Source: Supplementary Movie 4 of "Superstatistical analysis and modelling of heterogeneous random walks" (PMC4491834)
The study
The authors track individual tumour cells in different environments (a 3D collagen gel, uncoated tissue-culture plastic, fibronectin-coated plastic) and develop a statistical method that estimates, at each time step, how directionally persistent and how active a cell's movement is.

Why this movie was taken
It is the example of migration on a flat plastic surface coated with the adhesion ligand fibronectin. The cells are MDA-MB-231 human breast carcinoma cells, with no drug treatment or fluorescent marker described; the view is a single grey-scale transmitted-light panel. The black circles and red lines are not explained in the paper; they are probably tracked cell positions and paths. The clock, upper left, is in h and min and reads 00:05 in the first frame and 23:40 in the last usable one. Scale bar 100 µm. Unsure: the caption states 14 h, which does not match this clock, so a mix-up with the movie of uncoated plastic cannot be excluded.

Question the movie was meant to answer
How do individual cells move over many hours on this surface, and what shapes do their paths take?

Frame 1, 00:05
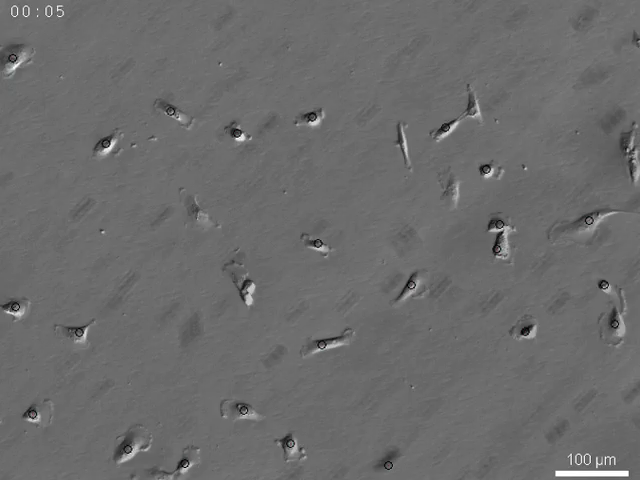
These MDA-MB-231 breast carcinoma cells are spread on the plastic and already polarised, mostly as isolated individuals. They are mesenchymal-like cells with weak cell-cell adhesion, so each largely steers itself. In such cells generally, Rac- and Arp2/3-driven actin assembly pushes out a thin lamellipodium, integrins (mainly α5β1 and αv types on fibronectin) grip the ligand and couple it to actin, and RhoA-driven myosin contraction pulls the body forward and releases the rear. A path stays straight while one front dominates and turns when fronts compete or collapse. The experiment asks how persistence and activity vary over hours within and between cells.

With no label, contrast comes from relief, so thick cell bodies stand out and thin lamellae show only as faint rims. Several cells along the lower part of the field have a broad, fan-like lamella on one side of the body, suggesting a single front. Others are spindles about 70 µm long, or have several corners, so their direction is unclear. A few are compact and poorly spread, and one carries bright rounded lobes, which could be retraction, division or death. A few pairs touch. No paths are drawn yet, so actual movement remains to be seen.

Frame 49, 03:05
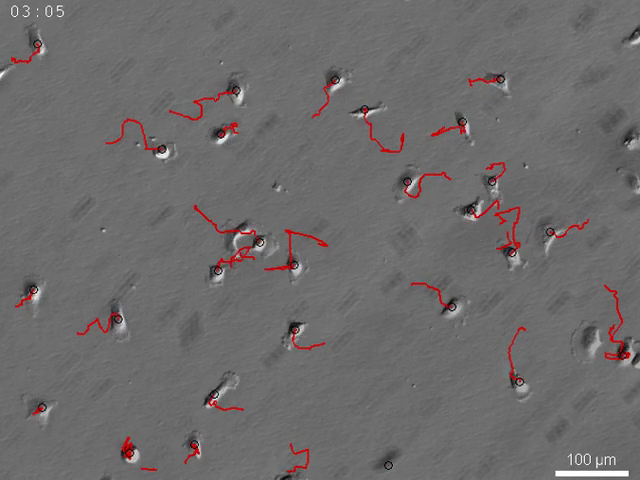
The cells now prove motile but very unequal, each steering itself with no common direction. Several travelled about 60-100 µm net in 3 h, roughly 0.3-0.5 µm/min, while others covered about 20 µm or less. Many paths run smoothly for tens of micrometres and then bend sharply, as expected if one lamellipodium dominates until a rival front replaces it. The long-tailed cell beside the right edge shows the cycle: its tail shortens within the first hour, probably by myosin contraction and adhesion release, and its body advances about 55 µm toward its broad lamella.

A fan alone did not predict travel, contrary to my earlier suggestion: one large fan-shaped cell at the lower left shuffled within a small patch until about 02:35. By 02:50 it had lost its lamella and become a smooth, round ball, which suggests rounding for mitosis rather than a failed front. The bright lobed body respread by about 01:30 as two flattened cells beside a third neighbour, so it was probably a daughter pair finishing division, not a dying cell. The touching pair separated after prolonged contact, fitting weak adhesion, though contacts may confuse track identities. The motionless circled dark patch is probably not a cell.

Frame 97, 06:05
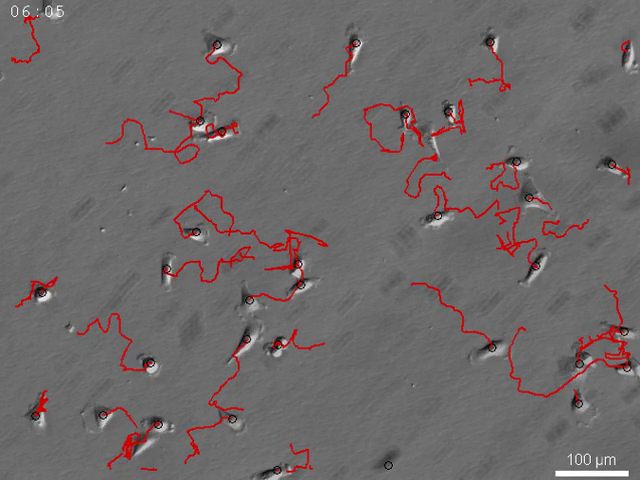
Individual cells are switching between travelling and stalled states, so activity looks like a changeable state rather than a fixed trait, and one standstill was a division. The rounded lower-left cell split into two small bright bodies between 03:10 and 03:20; both had respread by about 04:50 and stood roughly 70 µm apart by 06:05. In other cells, focal adhesions are taken apart at mitotic entry, which allows the rounding (PMC9106588).

One cell right of centre shuffled back and forth until about 04:35, then left and elongated, probably once one Rac-driven front outcompeted its rivals. The cell just below it instead held nearly one heading, covering about 80 µm in 3 h. Another, above centre, walked a wide loop back close to its 00:05 position: locally persistent movement with little net gain.

Collisions also redirect cells. Three cells lined up end to end above centre around 05:05; the lowest then reversed and retreated roughly 40 µm. That fits contact inhibition of locomotion, although spontaneous turning could look the same.

One cell flattened so thinly that its relief faded and its track broke, then it re-emerged elongated with a new one. The lower-left scribble mixes identities: after the division its track jumped to a cell that had entered from the bottom edge. The crowded lower right is probably mixed too.

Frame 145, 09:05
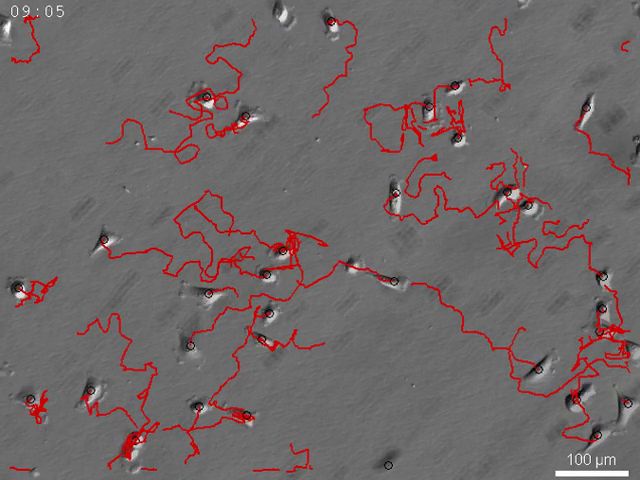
Speed and direction prove separable: a cell can pause without losing its heading. The persistent cell right of centre nearly stalled from 06:05 to 07:05, then went about 60 µm in 2 h in much the same direction. Its front-rear polarity, perhaps held by microtubules or an established rear, probably outlasted the pause.

A second division accounts for another standstill. The cell right of centre that had flattened so thinly drew itself in between 06:55 and 07:05, stayed a smooth ball for nearly an hour, and was two round bodies by 08:05. These respread within the next hour, while a third cell moved in from above and touched them, so three cells now share that patch. By contrast, a lower-left cell contracted into bright, ruffled lobes around 08:05 and respread within 30 min as one cell, suggesting transient contractility or blebbing, not division or death.

Other cells ran faster. One near the middle covered roughly 130 µm in 3 h, with an intermittently tracked cell behind it, while one at the left moved almost straight for about 90 µm. Yet the cell in the lower-left corner has stayed within a small patch for 9 h, so my "changeable state" reading needs qualifying: lasting differences between cells may also contribute.

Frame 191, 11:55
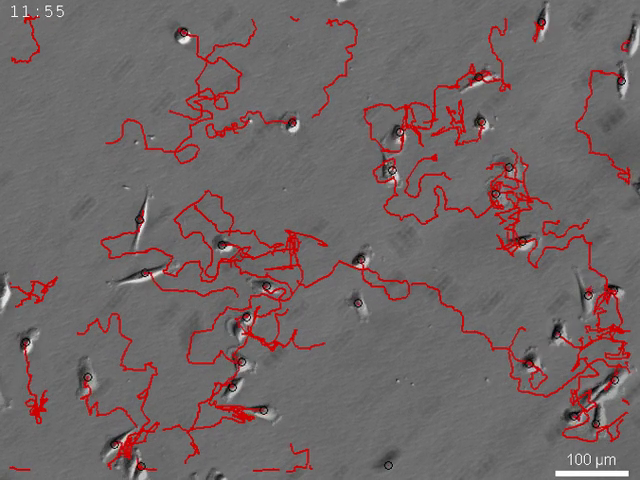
Prolonged stalling proves reversible, which weakens my inference of lasting differences between cells. The lower-left cell jittered until about 10:25, then advanced about 75 µm in 1.5 h, and its body can be followed throughout. A neighbour's branching protrusion had entered from the edge and reached it between about 10:05 and 10:40, then withdrew as the cell moved off, so contact may have triggered the run.

Fast runs also end. The leading middle cell contracted around 09:35, turned back and met its follower near 10:55. By 11:55 the two were about 60 µm apart, though which is which is unclear. Its front probably collapsed and a new one formed behind, with no contact visible ahead. An upper-left cell ran about 90 µm by 10:55, then lost its lamella and stayed smoothly round and nearly still for an hour, much like the cells that rounded before dividing.

Elongation does not guarantee travel: a left-hand cell advanced about 45 µm by 10:20, then stretched to about 95 µm while its body slid back and forth by less than 30 µm, perhaps because opposing ends pulled or its rear failed to release. The spindle near the upper right realigned with its right-angle turn, consistent with repolarisation.

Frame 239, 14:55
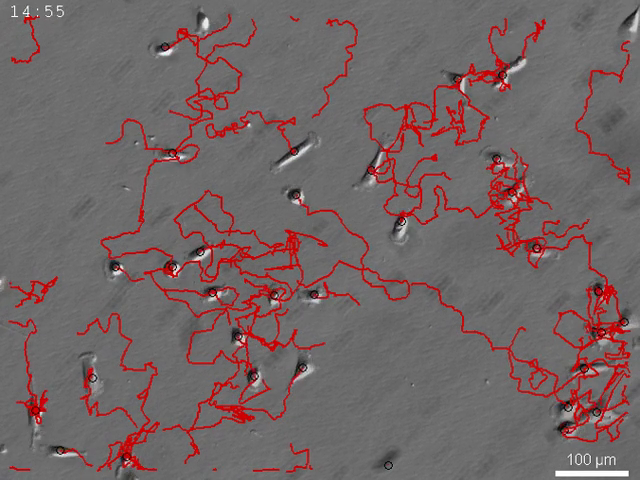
Another cell has divided, so what looked like a motility pause was mostly mitotic rounding. The round upper-left cell became two-lobed between 12:05 and 12:10 and was two adjacent cells by 12:55; these respread, one of them into a long spindle, and crawled roughly 70 µm apart by 14:55. Mitotic cells generally dismantle most focal adhesions (PMC9106588) and stiffen their cortex, then rebuild adhesions and polarity. This cell had been round for about an hour, as had the one that divided right of centre, so stops of that kind belong to the cell cycle rather than to the control of migration.

The stretched left-hand cell supports failed rear release as the brake: between 12:25 and 12:55 its lower end retracted and its body jumped about 45 µm upward. It then turned sharply and slowed. Stored tension probably powered the burst.

One middle cell, probably after reversing, ran about 125 µm with few turns, while its former partner stalled after about 60 µm. The lower-left jitterer reached the edge around 13:25, and apparently another cell now occupies its old patch, so that scribble combines different cells.

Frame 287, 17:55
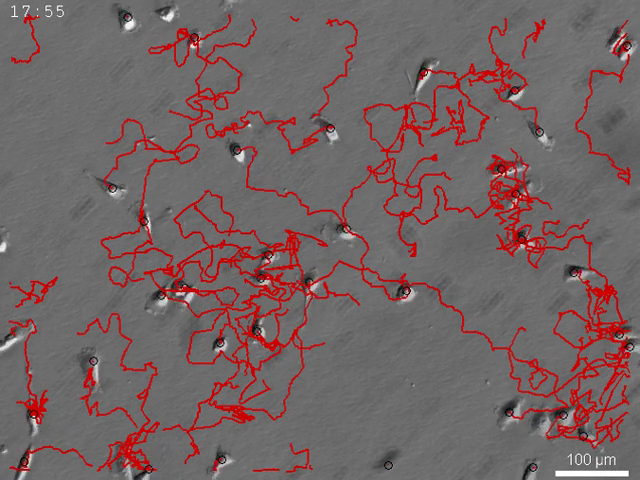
Rear release again looks like the step limiting some cells. Right of centre, one cell made little headway from about 15:25, stretched to roughly 90 µm by 17:25, then was compact at its leading end by 17:35; its track broke, so the jump of about 40 µm appears as a gap. A second cell, up and to its left, dragged a tail of about 60 µm from 16:25 to 17:25 while creeping forward, and sped up as the tail vanished. Myosin tension probably overcame the remaining integrin adhesions.

Dragging is not inevitable: a lower-middle cell held nearly one heading for about 120 µm. Around 16:55 a neighbour touched its rear; the runner continued while the neighbour retreated about 35 µm, consistent with contact inhibition acting on the cell whose front made contact. The earlier runner above centre-left turned almost at right angles near 16:00 with nothing visible in its way, suggesting a spontaneous switch of front.

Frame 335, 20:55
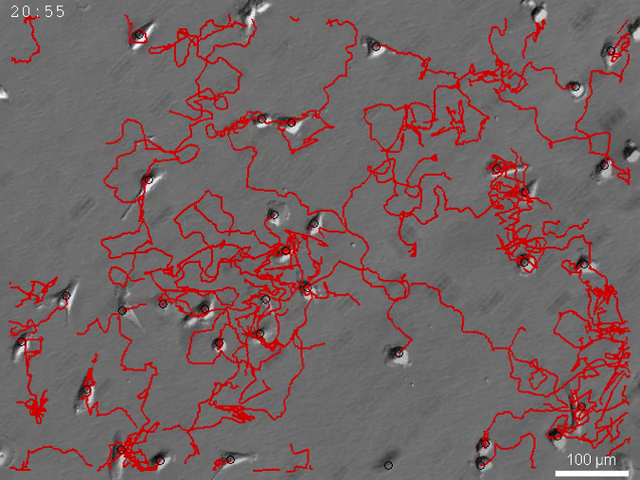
Rear release may also decide which end of a stalled cell becomes the front. The lower-left cell stayed stretched to roughly 60-70 µm, broad at its upper end, until 19:55; by 20:25 that end had retracted and the body had shifted about 40 µm toward the lower end. The broad front's adhesions probably yielded first under myosin tension, so a wide lamella does not guarantee the winning direction.

The cell near the top, right of the midline, made little headway until about 19:25, then lengthened along a new axis and ran about 70 µm in 1.5 h, consistent with repolarisation. Two neighbours to its right moved about 85-100 µm over the interval, while one cell in the dense right-of-centre tangle barely moved.

At the left, two cells met around 18:25; two lobes could still be told apart until about 19:10, but from 19:20 I can distinguish only one body, which later dragged a tail of about 60 µm. Overlap, extreme flattening of one cell, or fusion could explain this; transmitted light cannot separate them.

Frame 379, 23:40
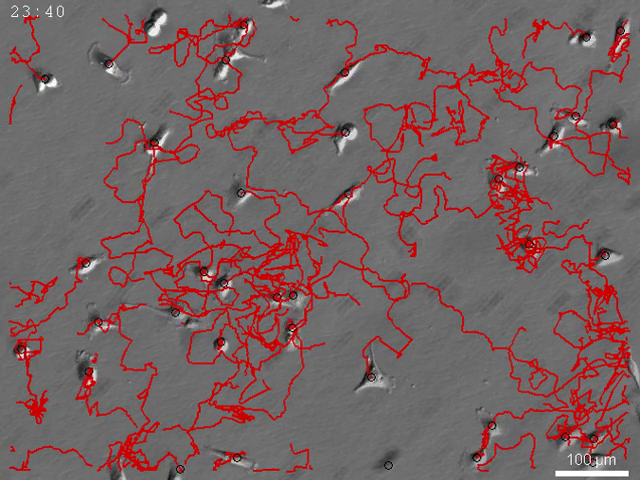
Repolarisation can precede travel: the cell right of the midline in the lower half stretched across its old heading by 21:20, then moved off along that new axis, turned almost at right angles, and by 23:40 had three corners after short runs of about 30-50 µm. Competing fronts probably take turns there. The cell near the top stalled while stretching until 22:40, then drew in its rear and advanced about 30 µm by 23:05, again consistent with delayed adhesion release.

Others stayed put: one compact cell at lower centre-left barely moved, and those in the right-of-centre tangle only shuffled locally. The left-hand pair again shows two rounded masses from about 22:10, which favours overlap over fusion. Two cells above centre closed up after 21:50; by 23:40 they form a smooth round lobe with a tapered tail, perhaps one cell rounding for mitosis beside a stretched partner, though overlap and fusion remain possible. At the upper left, two equal, smooth, round lobes joined at a waist came in from the top edge between 23:25 and 23:35. They look like a cell late in division, but neither rounding nor separation is seen.

Overall, paths combine short persistent runs, turns and reversible stalls, some of them divisions, with wide variation between cells.

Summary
These MDA-MB-231 cells migrate mostly as individuals, alternating persistent runs with turns and stalls. In such cells generally, Rac-driven actin assembly extends the front, integrins grip fibronectin, and myosin contraction detaches the rear. At 00:05 most were spread and polarised. By 03:05 some had moved 60-100 µm and others less than 20 µm, with no common direction. By 09:05, cells had stalled and restarted, one of them keeping its heading through a pause. One run ended when its cell reversed, between 09:35 and 10:55. Three cells clearly divided, at about 03:15 (lower left), 08:00 (right of centre) and 12:10 (upper left); the last two stood round for about an hour first. A daughter pair was probably respreading in the first hour, and another probable division was under way at 23:35. Some stalls are therefore mitosis, not a migratory state. Stretched cells jumped about 40-50 µm as their ends retracted, near 12:25-12:55 and 17:25-17:50, suggesting that delayed adhesion release stores tension. Some cells retreated after contact, and most groups separated. To 23:40, new fronts and turns kept appearing while other cells barely moved. Membrane activity was visible, but its molecular causes were inferred.

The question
This movie answers it partly. Over 30-min steps the marked cells moved at a median of about 0.5 µm/min (10th to 90th percentile about 0.15-0.85). When they moved in two successive steps, the headings agreed within 60° in about two-thirds of cases and reversed by more than 120° in about one in ten. Paths are irregular: smooth runs of tens to over 100 µm, abrupt bends, occasional loops and compact scribbles. At 06:05 one track loops back near its start while another holds a steady heading; by 11:55 long runs stand beside dense scribbles. At 17:55 and 23:40 both patterns persist, so cells are heterogeneous and switch state over hours. No shared drift is evident. Broken tracks and identity swaps, including one at a division, prevent firm conclusions about single cells in crowded areas. By eye, cells in the companion movie of uncoated plastic grow longer and retrace shared lines, whereas paths here spread more widely and overlap mainly in crowded clusters. One movie of each, with the coating uncertain, cannot attribute that to fibronectin.

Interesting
First, rear detachment often seems to limit travel: stretched cells stall, then jump when one end retracts, sometimes toward the end without the broad lamella. I am moderately confident. Paxillin and myosin imaging, traction-force microscopy, and mild ROCK or calpain inhibition would test whether tension and adhesion turnover set the timing.

Second, a patch right of centre, roughly 60 by 150 µm, holds two or three cells for most of the movie, although at least one left. The division there near 08:00 supplied an extra cell and another walked in, so retention need not be invoked. Uneven ligand, cell-deposited matrix or repeated contacts could still contribute; confidence is low. Staining fibronectin after tracking, with a nuclear label to follow lineages, would help.

Third, two pairs became hard to distinguish as separate bodies, at the left after 19:20 and above centre after 21:50. Overlap is simplest, since the left pair shows two masses again from about 22:10, and one cell of the other pair may be rounding for mitosis; fusion or engulfment is possible, with very low confidence. Mixed populations with different membrane and nuclear labels, imaged confocally, would distinguish these.

